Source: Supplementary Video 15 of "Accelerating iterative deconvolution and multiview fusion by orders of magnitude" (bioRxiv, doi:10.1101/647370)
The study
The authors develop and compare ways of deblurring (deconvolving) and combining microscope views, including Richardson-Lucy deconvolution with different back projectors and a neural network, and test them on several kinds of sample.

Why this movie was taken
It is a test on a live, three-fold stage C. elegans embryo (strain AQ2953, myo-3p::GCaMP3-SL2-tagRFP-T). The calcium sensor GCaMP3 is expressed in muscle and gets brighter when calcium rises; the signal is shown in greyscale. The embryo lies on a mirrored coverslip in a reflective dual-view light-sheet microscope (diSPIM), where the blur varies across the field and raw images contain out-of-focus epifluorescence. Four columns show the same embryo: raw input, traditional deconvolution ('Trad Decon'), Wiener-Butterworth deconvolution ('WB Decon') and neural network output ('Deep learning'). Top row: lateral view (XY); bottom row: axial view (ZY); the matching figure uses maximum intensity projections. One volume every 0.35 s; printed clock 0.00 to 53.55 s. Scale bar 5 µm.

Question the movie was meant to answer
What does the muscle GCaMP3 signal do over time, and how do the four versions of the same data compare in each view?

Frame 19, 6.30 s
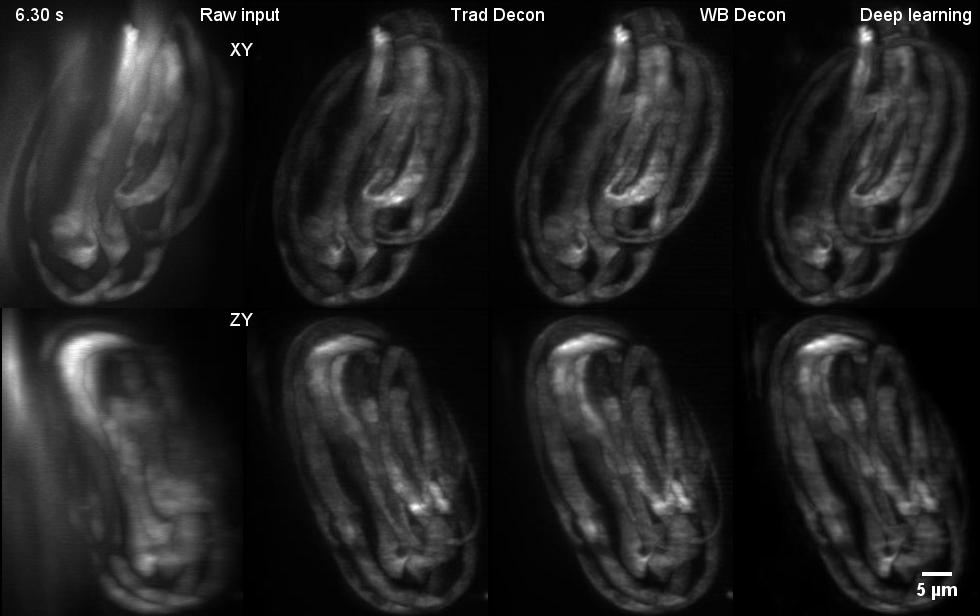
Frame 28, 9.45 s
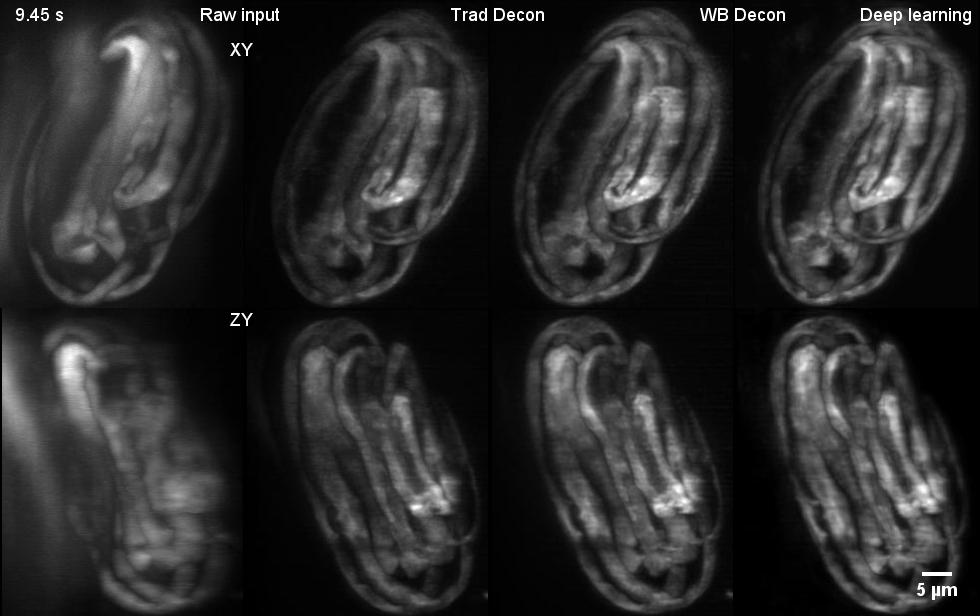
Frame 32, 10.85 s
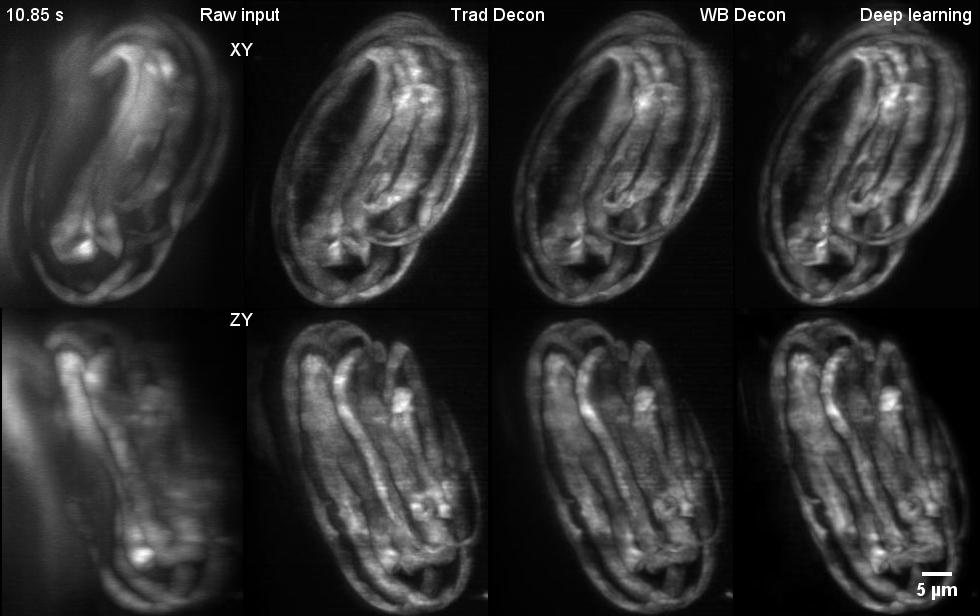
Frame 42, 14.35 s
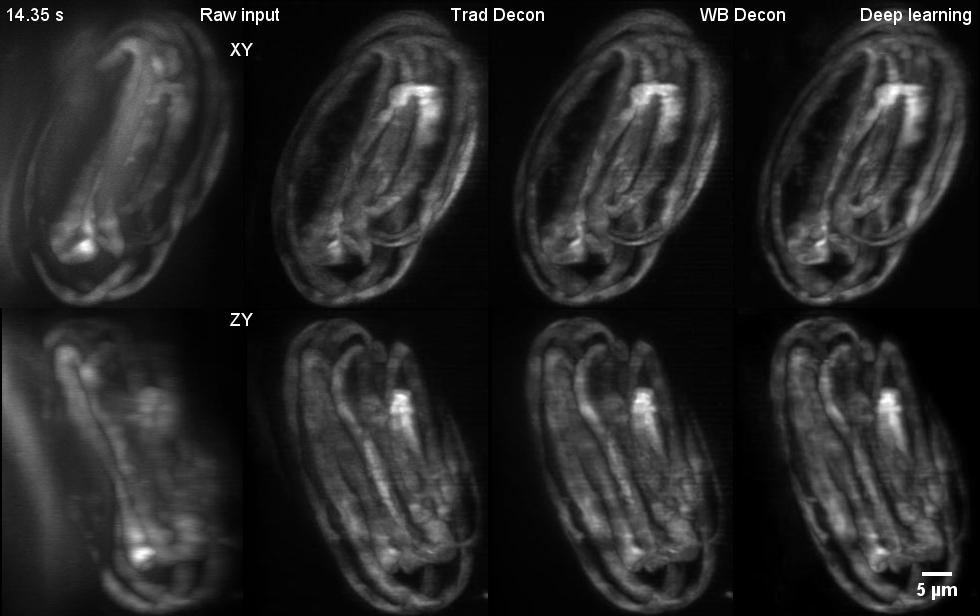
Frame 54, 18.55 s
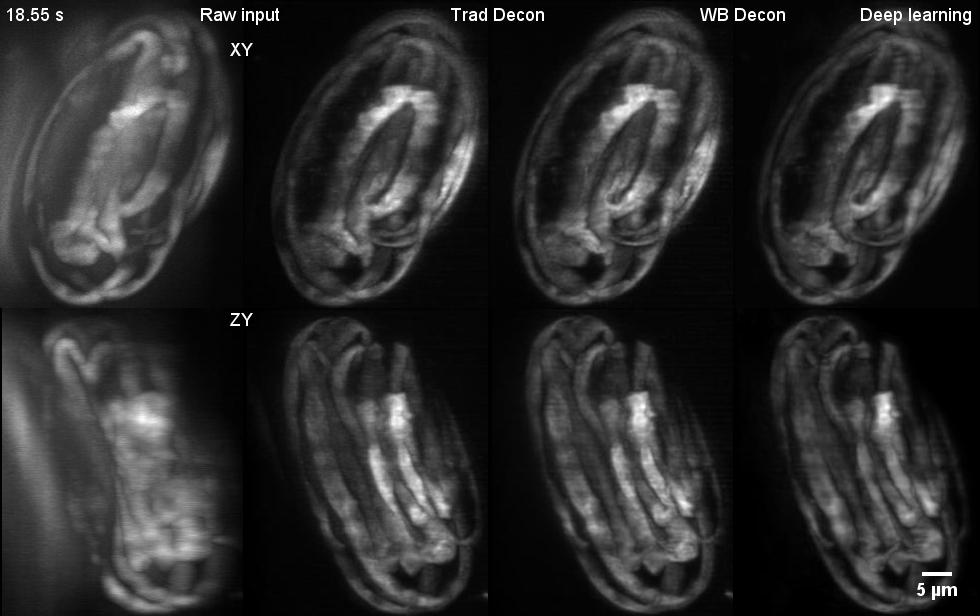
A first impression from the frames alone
A four-site activity sequence appears to run twice, about 15 s apart. The notes compare only loop and arm, but the order may be longer. Episode 1: loop from about 4.55 s, arm from 6.65 s, concave band standing out at 8.4 s and strengthening from 9.8 s, far-end focus by 10.15 s. Episode 2: loop from about 18.5 s, arm at 22.75 s, turn band at 24.15 s, far-end focus at 25.2-25.9 s. The folds hold roughly the same course in both. Inference: a stereotyped motor pattern, or a preferred excitation path through muscle, may exist before hatching. Two runs could be coincidence: the sites were picked by eye, the concave band was also bright at 1-4 s, and rolling contributes near 8 s.

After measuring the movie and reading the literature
Two muscle patches light twice; the rest doesn't
In one folded worm embryo, an inner body-muscle loop began to brighten before the arm joined to it in both of two events about 16 seconds apart, but the other two sites of the proposed four-step sequence kept no fixed place in the order.

Body-wall muscle in a three-fold C. elegans embryo flickers as the animal moves inside the egg. The first reader proposed that activity passes through four sites in a fixed order (loop, arm, turn band, far-end wedge), twice. Two of the four sites hold up, in two events from one embryo. The tests that would settle cause (a GCaMP/tagRFP ratio, tracked cells, more embryos) cannot be run on this movie.

Panels appear rescaled frame by frame, so traces were corrected by a tissue gain and checked against three other references. In the three deconvolved columns the loop and arm then brighten about 2- to 3-fold, peaking near 8 s and 24 s. Their maps match between events (r 0.67-0.79) and not with a flare at 16 s. The loop starts first in 2 of 2 events, in 18 of 18 analysis settings each; those settings share one recording.

Several results cut against a neat sequence. The raw column does not show the order in the first event. In the second, the arm peaks before the loop in 2 of 3 columns. The onset lag roughly doubles, from 1.0-1.7 to 2.6-3.1 s. The kymograph starts in mid-loop both times but is not a smooth wave. A shift test of loop-arm coupling passes in two columns and fails in the third (10 of 115).

The other two sites fail. The axial band is brightest at 3.5 s, before the first loop event, and its first-run onset is unstable. The lateral band is dim at 24-26 s, when it should be on. The wedge does rise after the arm in both runs, but also at 6.3-6.6 s, before the arm peak, and near 15 s with the loop off. A cap and rim flare lies between the runs.

What is seen is one muscle stretch brightening twice, loop first at onset. That this is calcium, in the same cells, spreading from loop to arm is inferred; the muscle also bends and thickens. Two events cannot show a rhythm, and no third followed in 29 s.

The source paper mentions calcium waves; its Fig. 4c and Fig. S3.5 are stills without traces. Wu et al. 2017 (PMC5682293), probably the origin of these data, already describe spreading waves and staggered onsets in neighbouring muscle areas. Ardiel et al. 2022 describe a motor pattern before hatching. The 2017 Biophysical Journal study was not available. What may be new is only the repeat at one place.

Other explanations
1. Stereotyped four-site motor sequence: band and wedge lack a fixed place, cap/rim flare has no counterpart; only 2 runs. About 0.05.

2. Movement, thickness or rolling as sole cause of loop/arm: 2-3x rises in both projections argue against, but no calcium-insensitive channel. About 0.2 as sole cause; it very likely contributes, especially to the lags.

3. Display rescaling: real, but loop and arm survive correction and three references. About 0.02 for loop/arm; plausible for part of the smaller band and wedge changes.

4. Different muscle cells at the same position in run 2: map r 0.67-0.79 argues against, but run 1 shows thin bright walls and run 2 a solid arm. About 0.2, compatible with the best explanation.

5. A periodic drive at about 16 s: one interval, no third event in the following 29 s. About 0.03.

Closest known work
NEAREST OPENED: PMC5682293 (Wu et al. 2017, Nat Commun; opened by passage; figures not viewed). Same strain, stage, 350 ms rate and method, and probably the origin of this recording (inferred: the source cites ref. 13). Reports calcium waves, a bidirectional spread within 1 s, and three neighbouring areas with dF/F traces, one lagging by about 350 ms. Same: local spread with staggered onsets. Left as new at most: the same loop/arm pair brightening twice, loop first, 2 of 2.

PMC9448323 (Ardiel et al. 2022, eLife; opened by passage): bend waves, directed bouts and rhythmic pauses before hatching; late motion needs synaptic release. Same: a prehatching motor pattern is already known. Differs: posture and neuron calcium.

PMC12799128 (opened by passage): DD neurons and GABA control early embryo motion; no muscle calcium sequence in passages read.

PMC3793928 (abstract opening only): six innexins couple body-wall muscle; a possible route for spread, untested here.

Ardiel et al. 2017, Biophys J, 'Visualizing calcium flux in freely moving nematode embryos': NOT opened, not returned by the search. Wu et al. call their dynamics similar to it; it could hold the same observation.

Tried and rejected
- Four-site order by half-rise: band onset unstable across columns and gain references.
- Smooth travelling wave along loop and arm: kymograph is non-monotonic.
- Order by peak time: reverses in run 2 in 2 of 3 columns.
- Whole-embryo recurrence: median pixel r at 16 s lag 0.24, 19% of pixels above 0.5 at 15.75 s, no parallel diagonal; the same pixel map does show the loop/arm repeat, so it can detect one.
- Gain as sole explanation of loop/arm: rejected.
- Patch phase-correlation: 14 px loop jumps follow brightness, so not used as evidence of movement; the wedge patch moves within about 3.5 px.
- Shift test of loop-arm coupling: passes in WB and DL, fails in Trad. A shuffle test of the four-site order was not run: two runs of sites chosen by eye would carry no weight.

